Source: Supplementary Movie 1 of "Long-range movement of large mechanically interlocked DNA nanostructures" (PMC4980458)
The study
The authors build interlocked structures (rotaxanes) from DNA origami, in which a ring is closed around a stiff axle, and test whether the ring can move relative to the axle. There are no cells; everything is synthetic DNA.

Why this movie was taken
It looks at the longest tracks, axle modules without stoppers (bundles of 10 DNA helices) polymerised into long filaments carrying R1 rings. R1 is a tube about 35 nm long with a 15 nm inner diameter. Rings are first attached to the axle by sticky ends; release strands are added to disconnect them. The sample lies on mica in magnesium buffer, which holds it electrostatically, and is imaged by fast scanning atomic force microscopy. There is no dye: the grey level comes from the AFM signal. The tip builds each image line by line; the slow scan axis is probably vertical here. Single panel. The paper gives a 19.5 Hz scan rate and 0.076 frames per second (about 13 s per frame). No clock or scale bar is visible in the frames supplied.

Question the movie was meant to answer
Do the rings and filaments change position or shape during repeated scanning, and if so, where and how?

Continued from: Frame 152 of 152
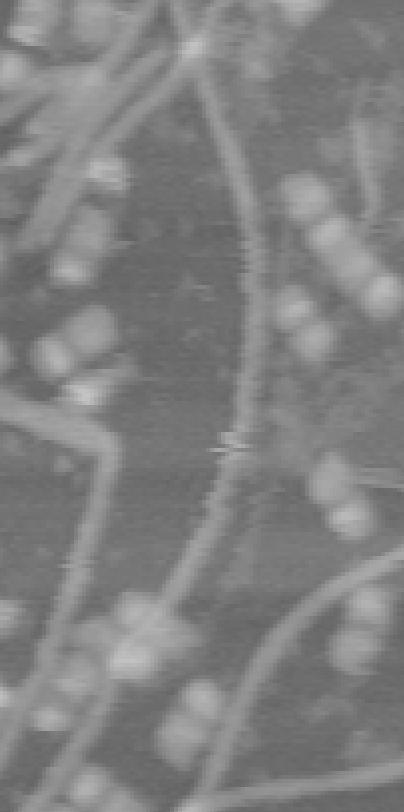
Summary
Synthetic DNA rings (R1) are closed around stiff DNA filaments. Magnesium holds the DNA to mica, competing with thermal motion and the scanning tip. Times assume one scan per movie frame.

At the start, filaments and taller bodies, probably rings, lay together, and one tall object already showed in slices on the central axle. It stayed by the row, then from about 3 min (frame 14) changed place with almost every scan: near the crossing in one image, farther along the axle in the next. The outward runs lengthened, reaching the bend at 14 min (frame 65), where many then ended. The ring stood still beside the pair for six scans (frames 97–102), was first carried low on the axle at about 23 min (frame 107), and was trapped against the low body at 28.5 min (frame 131). At about 31 min (frames 140–142) it collapsed into a flatter cluster that stayed until the end. Meanwhile most unthreaded bodies pivoted or made short shifts and the row held.

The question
Yes, but mostly in step with the scanning. One ring candidate moved along most of the central axle, between the crossing and the low body. Reference structures barely moved, so drift cannot explain this. From frame 14 to frame 131, 99 of 101 measurable steps ran toward the crossing in one set of alternate scans and away in the other. Successive images appear to run in opposite slow-scan directions: changes between them are smallest at the end of the image where one scan should stop and the next begin. In long outward runs the axle was ragged where the ring had been swept and smoother beyond. The tip therefore probably pushed the ring. The movie shows that R1 can travel along the axle over some thirteen ring-lengths; it does not show how far it slides by thermal motion alone. Threading and the ring's identity between scans remain inferred. The axle smoothed early and kinked and shifted in its lower middle around frames 110–114. Most other filaments kept their shape, except the splaying bundle filament.

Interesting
The alternation tests the method as much as the ring. A fast scanning tip disturbed even streptavidin-biotin bonds on DNA origami (PMC7496922). Confidence: high that the motion is scan-locked, moderate to high that pushing causes it. Scan in one direction only, pause between images and vary the force; track labelled rings by fluorescence without a tip.

The bend may contain a defect. Of the 20 outward scans from frame 65 to frame 103, 13 left the ring there, and a ragged spot persisted there after the ring was trapped elsewhere. A frayed joint or the loose DNA beside it could stop a pushed ring. Confidence: moderate. Compare ligated and unligated axles, and map stops against joints.

Paired bodies and the row stay together while pairs pivot. Rings may stack through blunt helix ends or share unpaired sticky ends. Confidence: moderate that they are bound, low on the cause. Cap the ends with poly-T, or add competitor strands, and count pairs.

The ring resisted the tip through both scan directions at the pair and at the low body, but collapsed only at the latter, abruptly along one tip line. Jamming followed by tip-induced collapse could explain this. Confidence: low to moderate, because an intact ring may be hidden in the cluster. Compare different tip forces and measure cluster heights.

